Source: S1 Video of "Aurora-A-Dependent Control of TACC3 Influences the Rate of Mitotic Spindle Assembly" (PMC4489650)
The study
The authors ask how the mitotic kinase Aurora-A and its substrate TACC3, a microtubule-associated protein, act on each other, and what this does in dividing cells. They edited both copies of the TACC3 gene in chicken DT40 B cells, which grow in suspension, and compared the mutant lines with unmodified cells.

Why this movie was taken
It is the wild-type (unedited TACC3) reference for the live-imaging comparison, with no drug treatment mentioned. The cell was transfected with GFP-tubulin, which labels microtubules and also unpolymerised tubulin in the cell; it is the only marker, shown in grey. Single panel, spinning-disc confocal, one frame every 3 min. No clock or scale bar is visible in the frames supplied. The file has 72 frames but only about 29 distinct ones, so many are repeats, and the 3 min interval should not be applied to every file frame. Part of a neighbouring cell may enter the field.

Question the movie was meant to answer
How does the tubulin signal change in shape, position and brightness as a wild-type cell goes through mitosis, and over how many distinct frames?

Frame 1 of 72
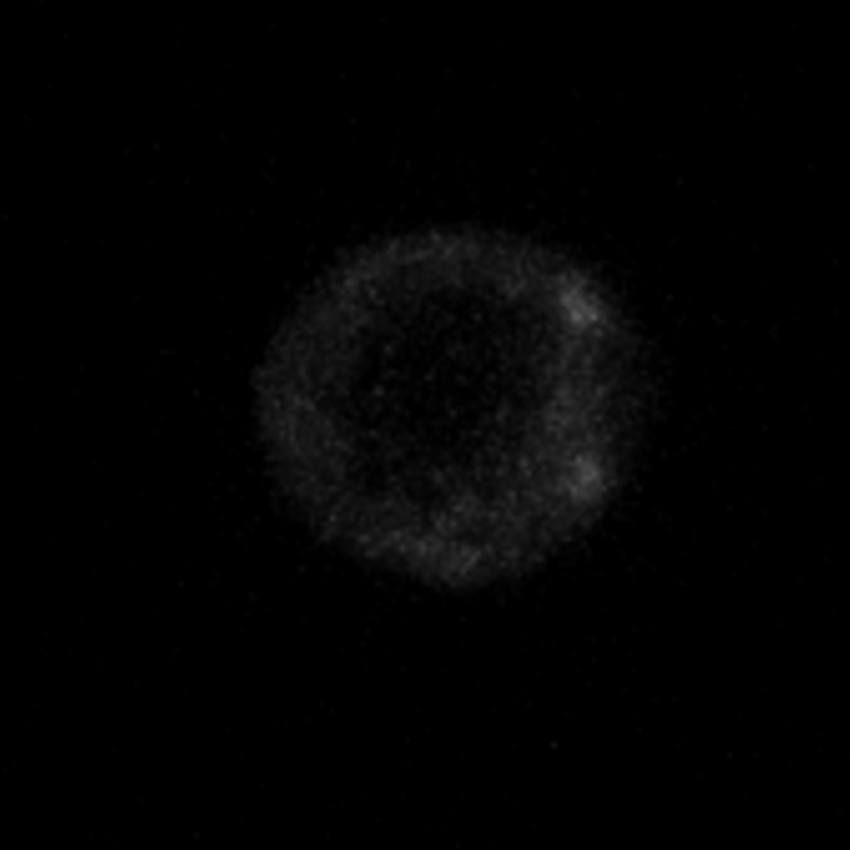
This DT40 B cell is preparing to divide, with its microtubules still organised around an intact nucleus. The nucleus fills most of the cell, as is usual in lymphocytes, and it stands out as a dark interior because the nuclear envelope keeps GFP-tubulin in the surrounding thin shell of cytoplasm. The diffuse signal in that shell is probably a mix of free tubulin and fine microtubules too faint to resolve.

Two brighter foci lie in the cytoplasm on the same side of the nucleus, well apart. They are most likely the duplicated centrosomes, each nucleating a small aster, already separated but not yet on opposite sides. That fits late G2 or prophase, though without a DNA or centrosome marker the stage is inferred.

In vertebrate cells generally, Aurora-A helps centrosomes mature and recruit more microtubule nucleators, and it phosphorylates TACC3, which then joins clathrin and ch-TOG on spindle microtubules to stabilise them. Once the envelope breaks down, tubulin can enter the former nuclear space, and the asters build a bipolar spindle that segregates the chromosomes. This unedited cell sets the normal course and duration of that sequence, against which the TACC3 mutants can be compared.

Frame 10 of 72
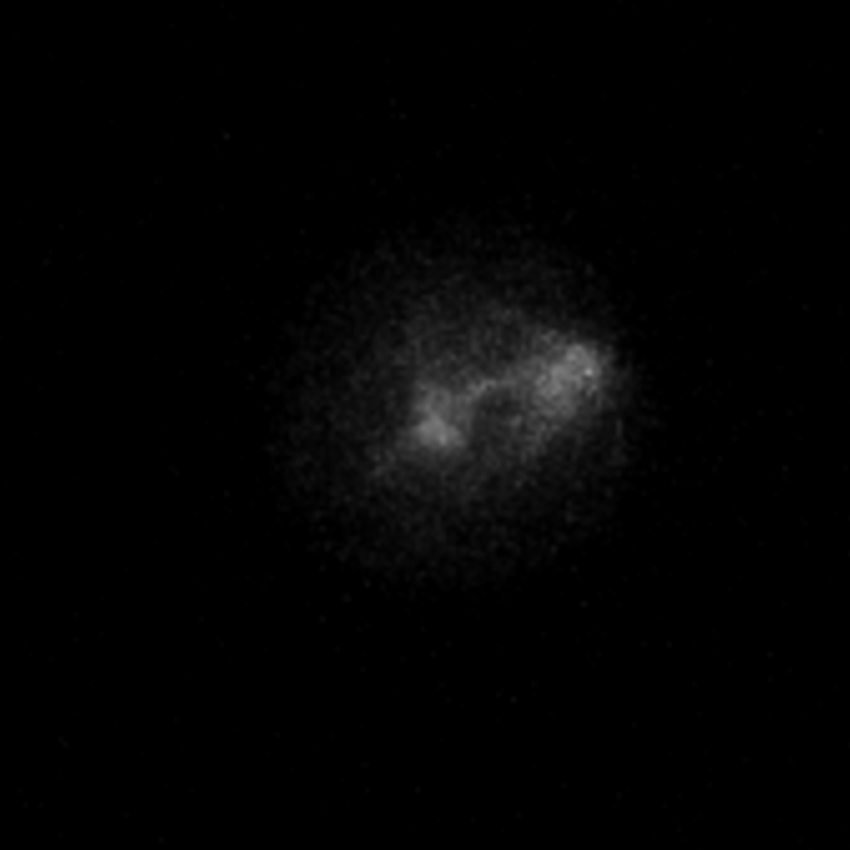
The cell has entered mitosis: its nuclear envelope has broken down and the two asters are now building a spindle in what was nuclear space. For most of the interval it stayed in its prophase-like state, with a dark nucleus and two foci whose position and spacing varied without steady separation, probably because this suspension cell rolls. The change then came abruptly, within one step of the movie. The tubulin-free interior is gone, both foci are larger and brighter, and a thin bundle joins them, while the surrounding cytoplasm has dimmed. That pattern suggests free tubulin is being drawn into polymer, as expected when mitotic kinases boost centrosomal nucleation. A change of focal plane alone would not easily explain it.

The bundle is probably early interpolar or chromosome-attached microtubules, and the dark pocket beside it may be chromosomes excluding tubulin. This looks like prometaphase. The sudden transition supports the earlier reading of the foci as centrosomes; TACC3's contribution cannot be judged from this unedited cell alone.

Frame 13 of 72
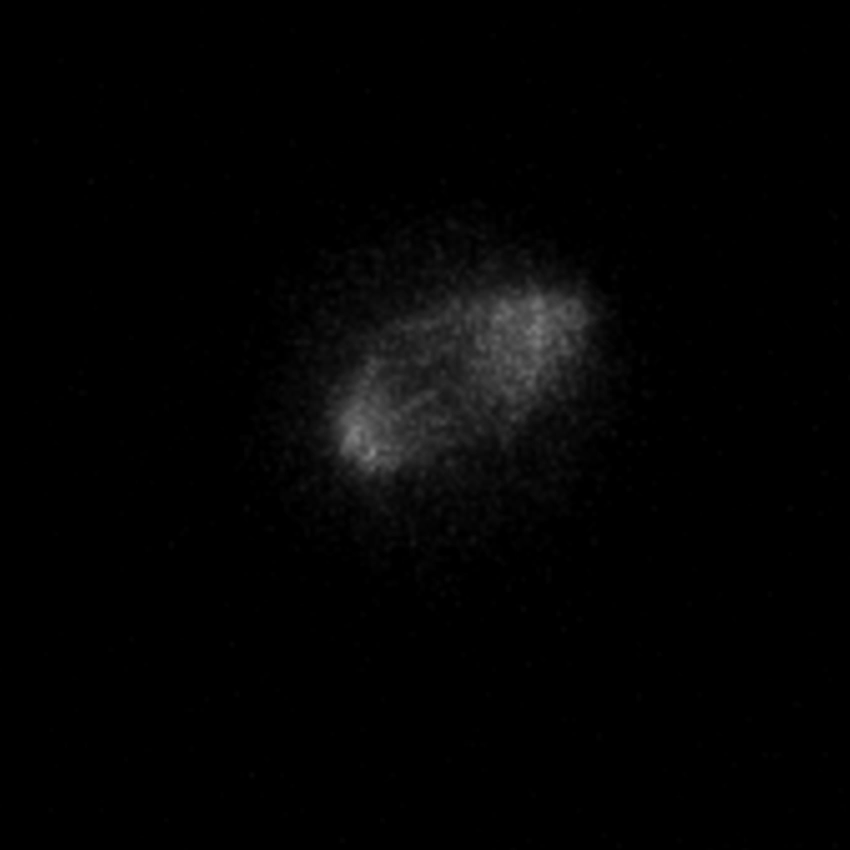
The cell has turned its two linked asters into a broader bipolar spindle, most likely in prometaphase. Faint microtubule tracks now bow out from both poles and enclose a dim centre, where before a single thin bundle joined the asters. The poles also lie clearly farther apart, and the cytoplasm outside looks emptier, consistent with more tubulin being held in the spindle.

In vertebrate cells, the kinesin Eg5 slides antiparallel microtubules to push poles apart, while kinetochores capture and stabilise fibres; both probably contribute here. The thin strand running inward from the more compact pole could be such a fibre. The dim centre is probably where chromosomes exclude tubulin, but alignment cannot be judged without a DNA marker.

The other pole is broad and diffuse, perhaps because it is tilted or less focused. Some of the apparent lengthening could likewise come from the spindle rotating into the focal plane, though tilt alone would not explain the new tracks.

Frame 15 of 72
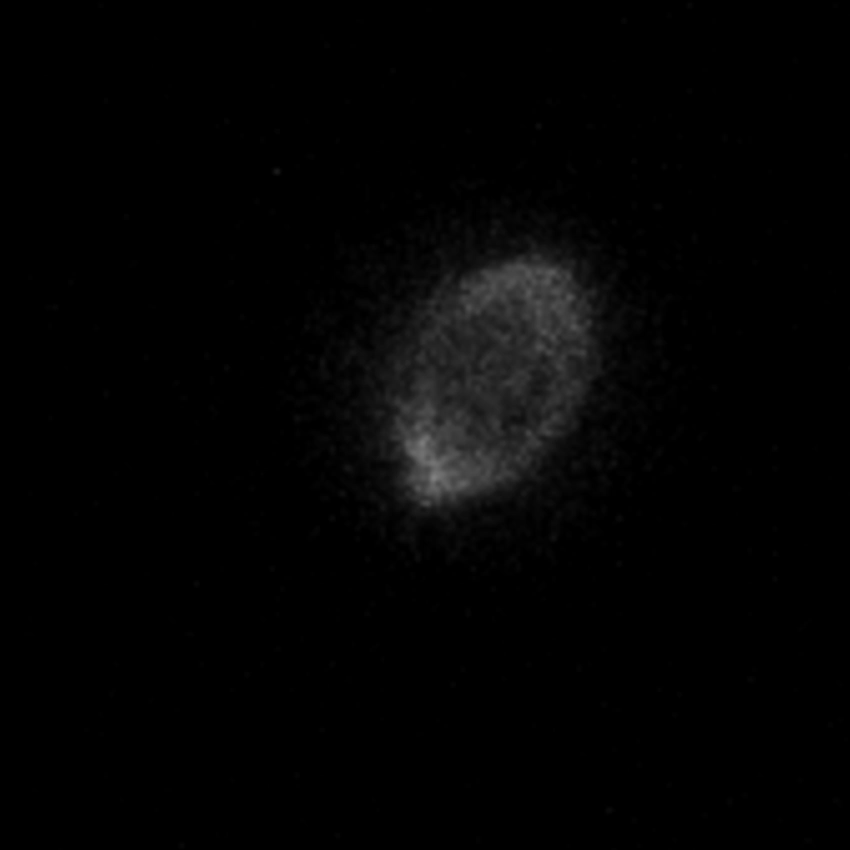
The cell now holds a fuller bipolar spindle, probably still in prometaphase, but has not visibly begun to separate its chromosomes. The bright oval is the spindle and not the cell's edge: dim cytoplasm surrounds it on every side, and the dense array holds more than four fifths of the tubulin signal in this section. Tubulin fills the region between the poles as a plateau, about four times brighter than the peripheral cytoplasm, where the prophase interior was darker than its surroundings. A nucleus that was still closed would not give that pattern, so the envelope is open.

The poles are about as far apart as in the last step, so the spindle has filled out rather than lengthened. In vertebrate cells, microtubules nucleated near chromosomes and kinetochore fibres add to those from the centrosomes, and Aurora-A-phosphorylated TACC3 with clathrin and ch-TOG helps stabilise the kinetochore fibres (PMC4365485); none of these is labelled here.

One pole remains focused, with microtubules diverging from it. The other has spread into a broad cap while the spindle axis turned by about 30 degrees, so it has probably tilted partly out of the focal plane, though a less focused pole is also possible. Chromosome alignment cannot be judged without a DNA marker.

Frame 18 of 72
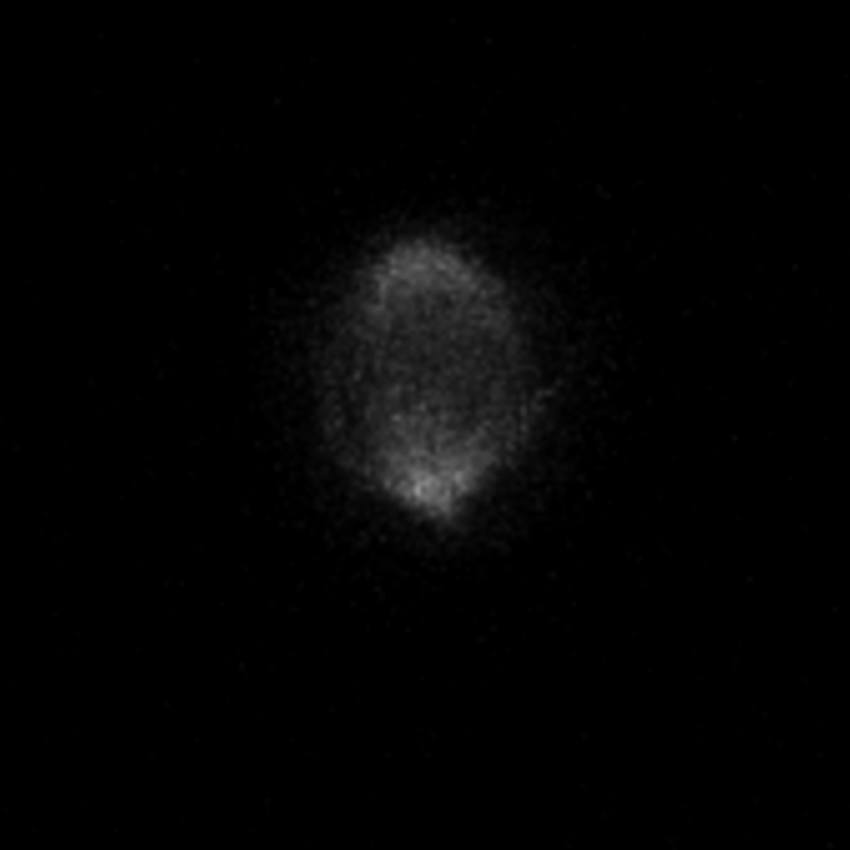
The cell keeps its bipolar spindle at nearly constant length, most likely while chromosomes are still being captured and aligned. Tubulin is densest at the two ends and falls to less than half that level midway between them, as expected when microtubules converge on the poles and chromosomes occupy the middle. The sharper pole opens inward as a short fan, probably microtubules growing from its centrosome. The opposite end remains a broader cap, so a second centrosome there is inferred.

The spindle axis has turned about another 30 degrees in the same direction. This suspension cell may have rolled, or the spindle may have rotated inside it; a round cell with no other landmark cannot separate the two.

Between the poles the signal is still several times that of the cytoplasm outside, so microtubules occupy the former nuclear space, although single fibres from pole to pole are not resolved. The poles are no farther apart than in the last step and there is no furrow, so the dimmer middle is not evidence of anaphase. Whether this is prometaphase or early metaphase cannot be told from tubulin alone.

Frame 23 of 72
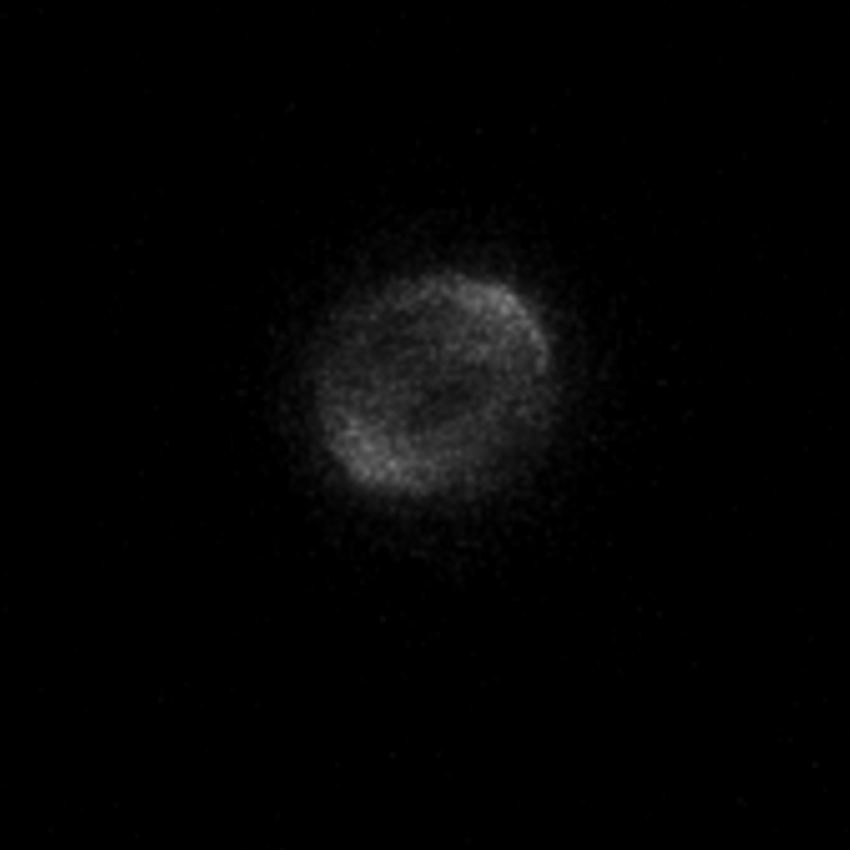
The cell holds a bipolar spindle without entering anaphase, so the time is probably going to chromosome capture and alignment. Early in the interval both ends tapered, including the one that had been a broad cap. This strengthens the case for two focused poles, and at that moment they were slightly farther apart than before. Both ends have since flattened into crescents at the edge of a shorter, rounder spindle, which still lies inside a fringe of dim cytoplasm.

The axis barely moved at first, then turned back by about 35 degrees, opposite to its earlier swing. Tilt of the poles out of the focal plane would explain the shorter, blunter appearance, but real shortening cannot be excluded from one section.

The signal crossing the interior remains about three times that of the peripheral cytoplasm. The darker patches within it are probably chromosomes excluding tubulin, although individual fibres are not resolved. With no sustained pole separation and no furrow, anaphase has not begun. The array could be prometaphase or metaphase, since tubulin does not show whether the chromosomes have lined up.

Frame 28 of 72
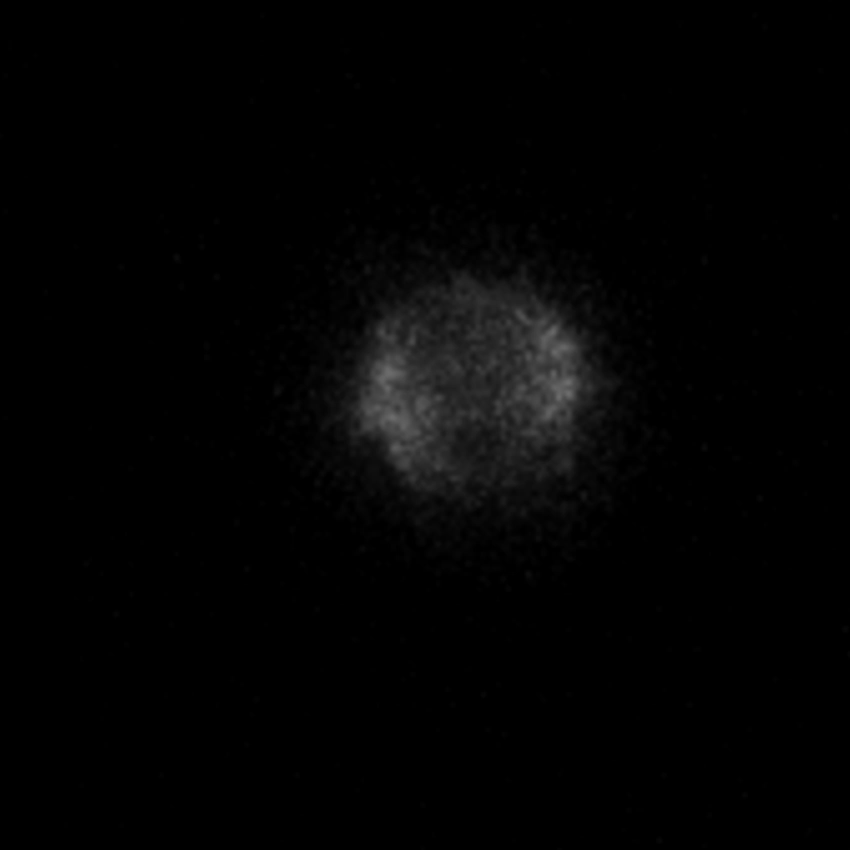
The cell still holds a bipolar spindle, now shorter and rounder, and has not begun to separate its chromosomes. Partway through the interval one pole gathered around a brighter spot and opened inward, as microtubules growing from a centrosome would. Both poles are now broad bands. The compact spot was brief, more easily explained by a centrosome passing through the focal plane than by assembly and loss of a pole.

The apparent distance between the poles has fallen by about a sixth since the last described step, and the axis turned by roughly another 35 degrees late in the interval. Tilt out of the focal plane could shorten the spindle in projection, and so could a real contraction; one section cannot separate them. Either way there is no pole separation or furrow, so anaphase has not begun.

The dense array still holds about 85% of the tubulin signal in the section and total signal has hardly changed, so there is no sign of net microtubule loss or strong bleaching. Its interior is several times brighter than the surrounding cytoplasm, which confirms an open nuclear space. The stage is probably late prometaphase or metaphase, but a chromosome plate cannot be seen with tubulin alone.

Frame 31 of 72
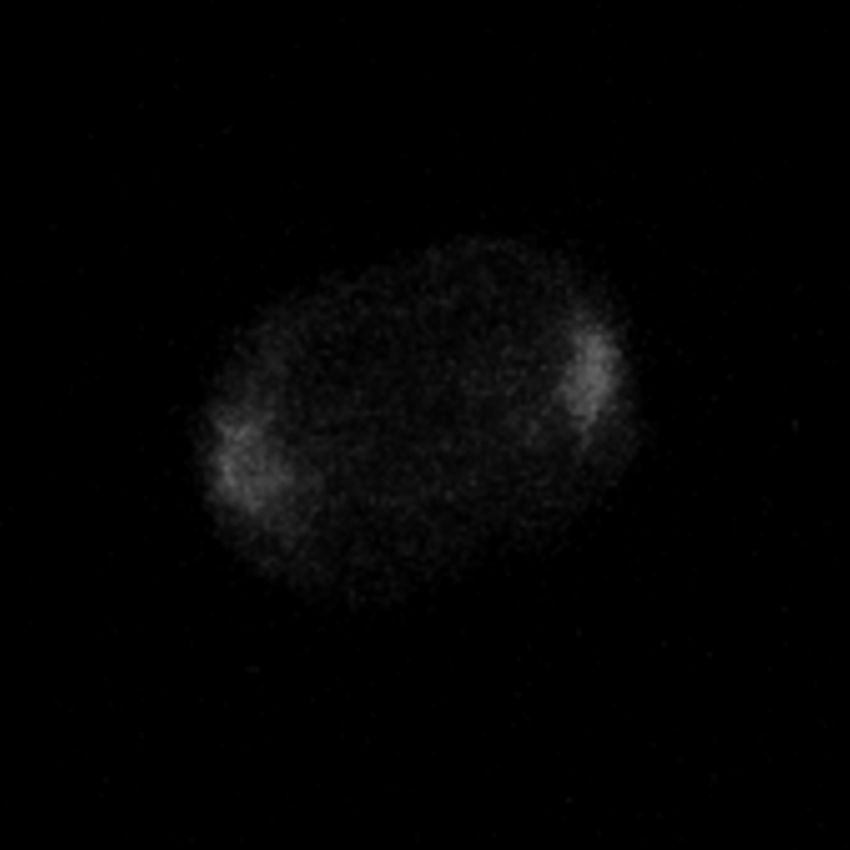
The cell has probably entered anaphase, pulling its two spindle poles to opposite ends. Their separation has more than doubled within one 3 min step. Each pole is now a compact tubulin mass near the cortex, and the cell has stretched along the same axis by about 40%. Rolling could have hidden part of the earlier length, but would not readily explain all of these changes together.

In vertebrate anaphase generally, separase cuts cohesin, kinetochore fibres shorten, and sliding midzone microtubules plus cortical dynein separate the poles. The spindle's dense tubulin has also largely dispersed: the region between the poles has dropped to about the level of the surrounding cytoplasm, while the cytoplasm near the cortex has brightened. This fits spindle microtubules thinning out and returning free tubulin to the cell. No distinct midzone bundle or clear furrow is visible yet, and chromosome separation remains inferred because DNA is unlabelled.

The cell is dividing along the axis the spindle reached in the last step, to within a few degrees, so whatever turned it earlier had largely stopped.

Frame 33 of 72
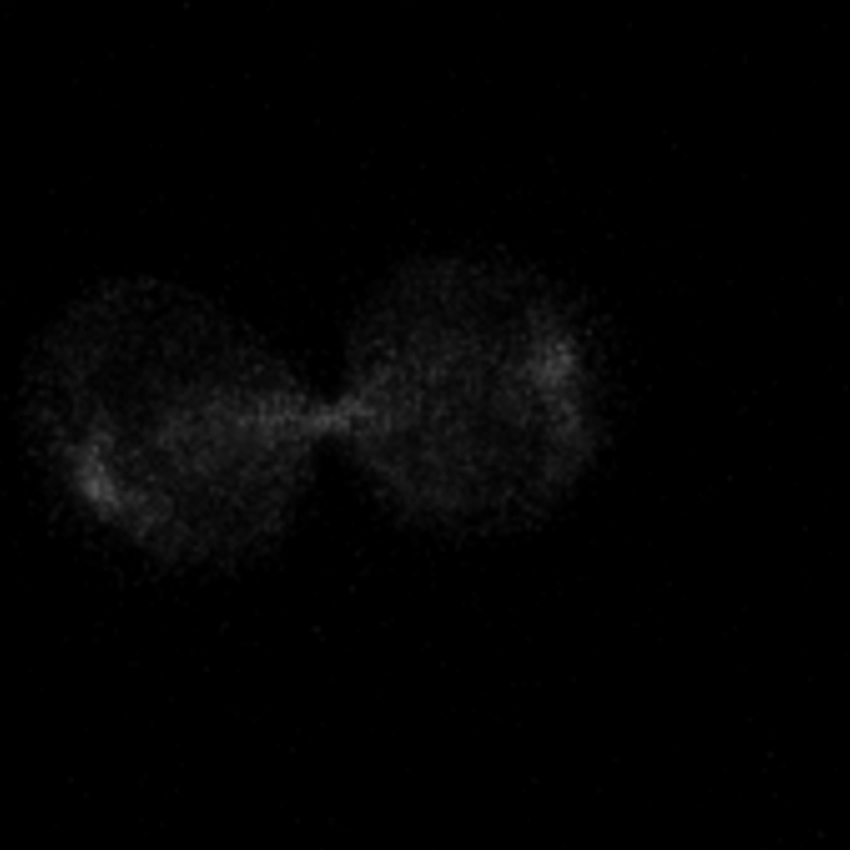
The cell is now in cytokinesis: its cortex has pinched inward between the poles, leaving two rounded daughters joined by a narrow neck. This took only two file frames, probably a single real time step, so furrowing was fast and its start was not captured. It confirms the anaphase reading of the previous note.

A tubulin bundle now runs through the neck and splays into both daughters. It is most likely the central spindle, whose antiparallel microtubules the furrow has gathered together. In animal cells generally, PRC1 and centralspindlin bundle these microtubules, and the RhoA activator Ect2 drives an actomyosin ring between the separated chromosomes; none of these is labelled here.

The polar tubulin has moved farther apart and thinned into weaker crescents at the far cortex, probably as spindle fibres shorten and disassemble, though focus or bleaching could contribute. The daughters are still connected, so abscission has not been shown.

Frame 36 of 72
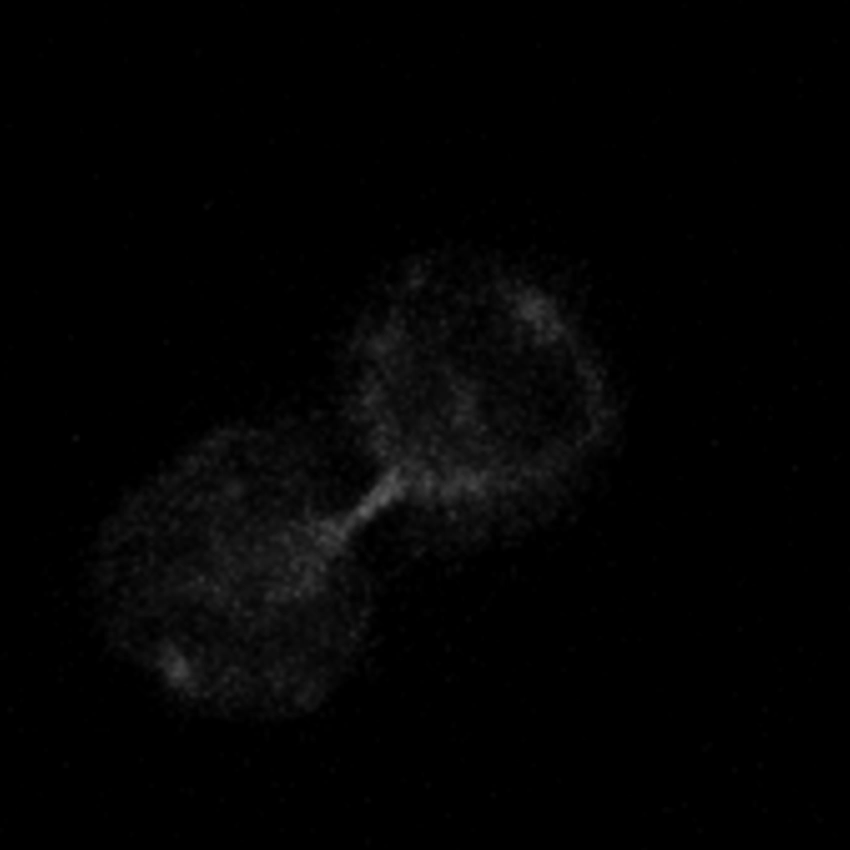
The cell is finishing cytokinesis: the short neck has become a thin intercellular bridge, and the central spindle inside it has been compacted into a dense rod of microtubules. In one 3 min step this bundle has become about a third narrower and a third brighter, so the same microtubules are probably being packed more tightly. It still fans out into both daughters, so they remain connected. In animal cells generally, ring closure packs these antiparallel microtubules into a midbody, which later recruits the abscission machinery. No central midbody gap is resolved here.

The polar tubulin has shrunk from crescents to small spots at the far cortex, probably centrosomes left behind as spindle fibres disassemble. Their separation has barely changed, so pole movement seems largely over. One daughter now has tubulin along its periphery around a darker interior, which fits interphase microtubules regrowing around chromosomes or a re-forming nucleus. The other daughter shows this less clearly, perhaps because of its focal plane. The turned division axis is most simply the pair rolling.

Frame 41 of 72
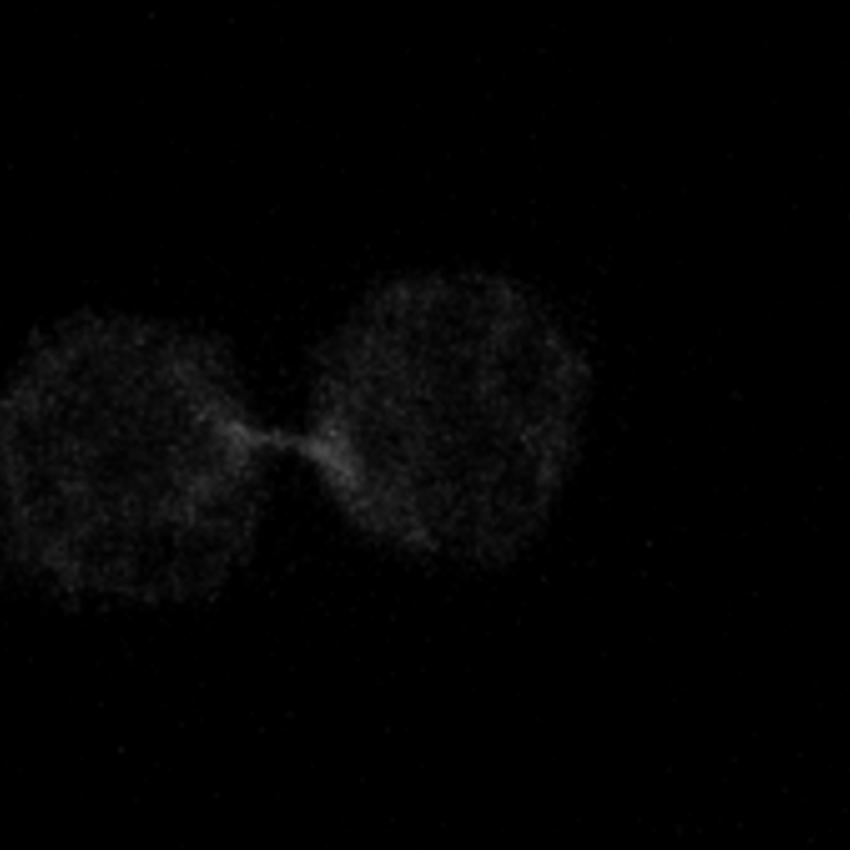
The daughters are still joined, and their bridge is losing or rearranging microtubules as the spindle is dismantled. The dense rod first stayed continuous and fanned into both cells. It is now a fainter strand, its middle about half as bright as at the last described step, with the brightest tubulin at the two bridge mouths. This fits further constriction with the remaining bundle ends flaring into each daughter, though tilt out of focus could also dim the middle. The strand is unbroken, so abscission has not occurred, and a midbody gap is not established.

The spots at the far cortex dimmed together in both daughters while still present, then neither stood out, and weak, grainy tubulin fills both cells. In vertebrate cells generally, APC/C-Cdh1 degrades Aurora-A in late mitosis (PMC2668763) and centrosomal nucleation falls, which would probably have this effect; focus and bleaching may add to it. Partway through, tubulin arms ran from the bridge along the border of a dark interior in one daughter, and the other also had a dark interior with a tubulin rim. These are indistinct now, so nuclear re-formation remains likely but unproven. The pair has turned again, probably by rolling.

